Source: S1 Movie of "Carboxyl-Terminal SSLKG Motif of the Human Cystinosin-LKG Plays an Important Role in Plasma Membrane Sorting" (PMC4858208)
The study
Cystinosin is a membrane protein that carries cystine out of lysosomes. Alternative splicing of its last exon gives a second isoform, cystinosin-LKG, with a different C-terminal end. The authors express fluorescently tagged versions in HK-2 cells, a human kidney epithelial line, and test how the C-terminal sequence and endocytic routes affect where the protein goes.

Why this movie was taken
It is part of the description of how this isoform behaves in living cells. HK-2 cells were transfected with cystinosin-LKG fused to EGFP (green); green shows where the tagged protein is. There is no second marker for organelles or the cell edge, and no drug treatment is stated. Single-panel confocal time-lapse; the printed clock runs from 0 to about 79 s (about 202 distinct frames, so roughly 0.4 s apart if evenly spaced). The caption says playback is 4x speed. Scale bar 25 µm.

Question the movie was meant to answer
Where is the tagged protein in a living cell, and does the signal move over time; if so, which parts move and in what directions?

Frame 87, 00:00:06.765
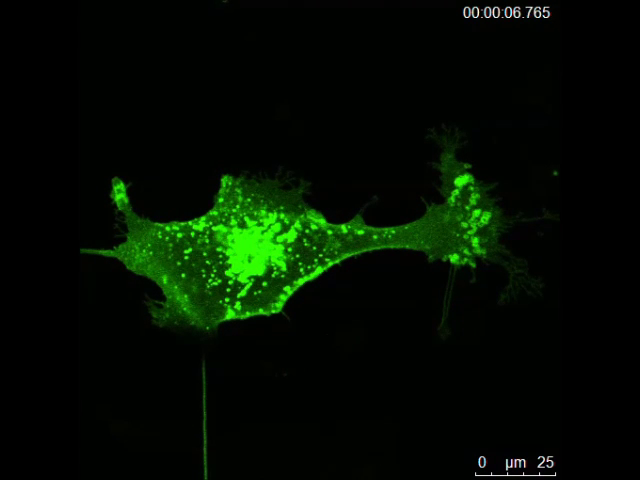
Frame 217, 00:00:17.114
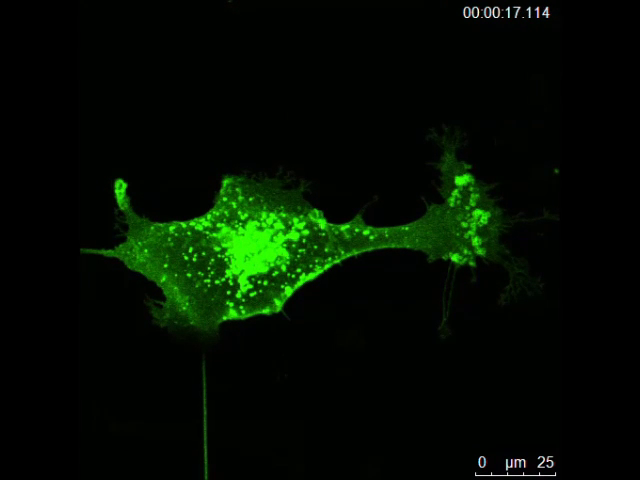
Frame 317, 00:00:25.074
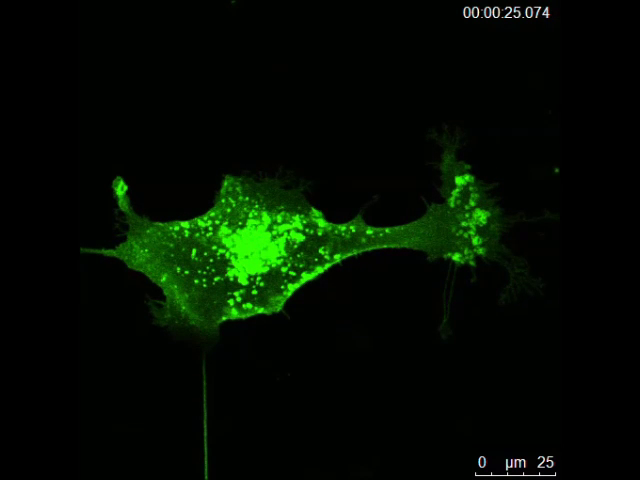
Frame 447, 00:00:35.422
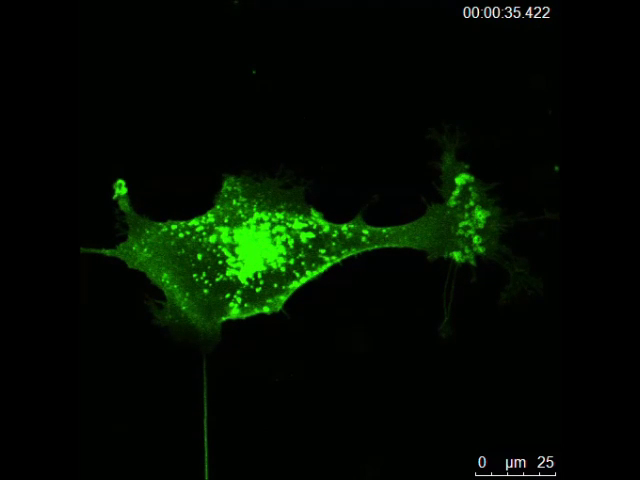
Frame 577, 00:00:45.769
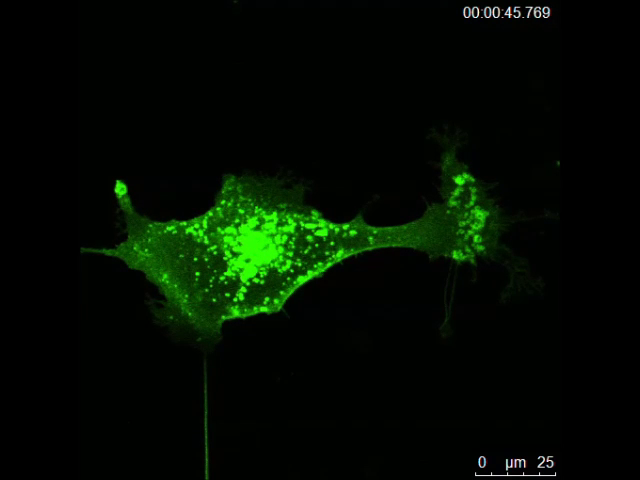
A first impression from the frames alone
One narrow lane carries cystinosin-LKG vesicles both ways for about a minute, then goes quiet. Seen: the elongated element (about 2-11 s), the tail on the mass (12-18 s), the staged outward group (18-28 s) and the margin-to-mass chain (41-55 s) all lie in nearly the same strip of cytoplasm. The chain splits both ways, and by about 60 s the strip is largely clear, with no later group crossing. Nearby cytoplasm carries mostly scattered single puncta. Established: lysosome-like organelles use kinesin and dynein on shared microtubules. Inference: one microtubule or small bundle may serve as a persistent two-way lane, and losing it (depolymerisation, sliding or leaving focus) could explain the sudden quiet and the shift to movement along the margin. Chance reuse of a short path remains possible.

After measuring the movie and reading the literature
A vesicle-filled strip that empties in seconds
In one living kidney cell, a strip between the central vesicle cluster and the lower cell edge held vesicles carrying a tagged cystine transporter for nearly a minute, then emptied once within about ten seconds as those vesicles moved to either end.

What cannot be tested comes first. The claim that a microtubule forms this lane and is lost near 60 s needs a tubulin label, z-stacks and nocodazole; the paper has one movie, of one cell, with one channel. The tests of a special transport lane that could be run came out against it.

In that cell the lower strip between the vesicle mass and the margin is bridged by vesicles for nearly a minute. Two of five episodes, the rod at 2-11 s and the chain at 41-55 s, lie on one axis within about 1.3 um; the other three scatter sideways. Long occupancy alone is ordinary: 44% of 505 comparable strips round the mass are as full, though only 12% of those below it. Strips 12 px aside are mostly emptier, those 20 px aside are not. Fast steps are no commoner than elsewhere (21.9 against 22.3%) and no better aligned (0.78 against 0.76). Steps go both out and in, but no complete crossing could be followed. 'Occupied by vesicles that move both ways' is fair; 'one lane carries' is not.

The emptying is the solid part, as one event. Bright area in the gap falls from about 0.28 to 0.02-0.04, mostly between 53 and 62 s. Three adjacent sectors of 30 fall to 8-22%, and none of 328 similarly occupied (overlapping) strips fell below 0.3. One other sector showed a brief drop at 20 s. Vesicles are seen leaving: the chain parts, its upper piece joins the mass and its lower piece the margin. Background and margin do not jump at 60 s, though a neighbouring background dims between 30 and 60 s. The strip is not wholly quiet: faint puncta remain beside it.

Ordinary stop-and-go traffic, with a few vesicles leaving and none replacing them, is the best reading at about 55%. Track loss (20%) and a snapped tubule or tethered chain (15%) remain open; all causes are inferred.

The source paper tracked this same cell. Its Fig 5A plots both directions through this corridor and many other routes, and its text reports movement to the membrane and back. It pools time and does not show the emptying. The nearest paper I opened, PMC5482975, shows endolysosomes pausing, switching and reversing on imaged microtubules. What remains new is a timed description of one strip emptying to both ends, in one cell: modest interest.

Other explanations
(1) Loss, sliding or bending of a microtubule or bundle at 55-60 s. For: unusual drop (0 of 328 null strips), neighbouring sectors clearing together, the chain bending and looping at 52-59 s. Against: vesicles leave to both ends, and a faint punctum still moves outward beside the lane. Not testable without a label. About 20%.
(2) A tubular organelle or tethered vesicle chain that snaps and retracts. For: rod at 2-11 s, zig-zag chain and its separation at 53-59 s. Against: separate puncta resolve within the chain; tethering not testable in one channel. About 15%.
(3) Passive confinement between excluded regions (nucleus, stress fibres). For: dark areas on both sides. No marker; does not explain the emptying. About 6%.
(4) Artefact (focus, bleaching, codec). For: the dim background of the neighbouring control gap falls 50.5 to 39.5 between 30 and 60 s, faster than the strip's, and the margin falls to 130 at 70-80 s. Against: strip background 44.4 to 43.8 and margin 137.1 to 138.3 across 60 s; vesicles are seen moving out; bleaching corrected. No z-stack, so a small focus shift is not fully excluded. About 4%.

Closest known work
Nearest opened: PMC5482975. Same: endolysosomes pause (about 6 s), pass, switch and reverse on shared microtubules, then clear. Differs: filaments imaged, single intersections, no whole strip emptying. Left as new: only the timed description of one multi-vesicle strip emptying to both ends.
PMC4858208 (source; passages and figures opened): same cell, both directions plotted; no time course, no cytoskeleton.
PMC3908945 (opened): lysosomes in monkey kidney cells alternate microtubule runs and diffusion; no repeated path.
PMC9845747 (opened): review; tubulin marks and motor preference. It cites Mohan 2019 on detyrosinated microtubules constraining lysosomes, which I could not open.
PMC12206772 (opened): review of lysosome motors and tracks.
PMC9452499, PMC8938454 (openings only): two-way lysosome movement through ARL8 and RUFY3.
None of the papers I opened describes such an emptying; the search covers titles and abstracts only.

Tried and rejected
Full crossings: tracks too fragmented; only 13 net displacements of 7 px or more in the gap, several too slow for motor runs, so no crossing is claimed.
Lane-specific speed or alignment: tested, not found.
Unusual occupancy of the lane: tested against 505 strips, not found (44% as occupied).
Emptier flanks: true at 12 px, not at 20 px.
Focus, bleaching and drift as causes of the clearing: tested, not favoured.
A kymograph streak at 69-72 s taken for a full fast run was a dim punctum beside the lane.

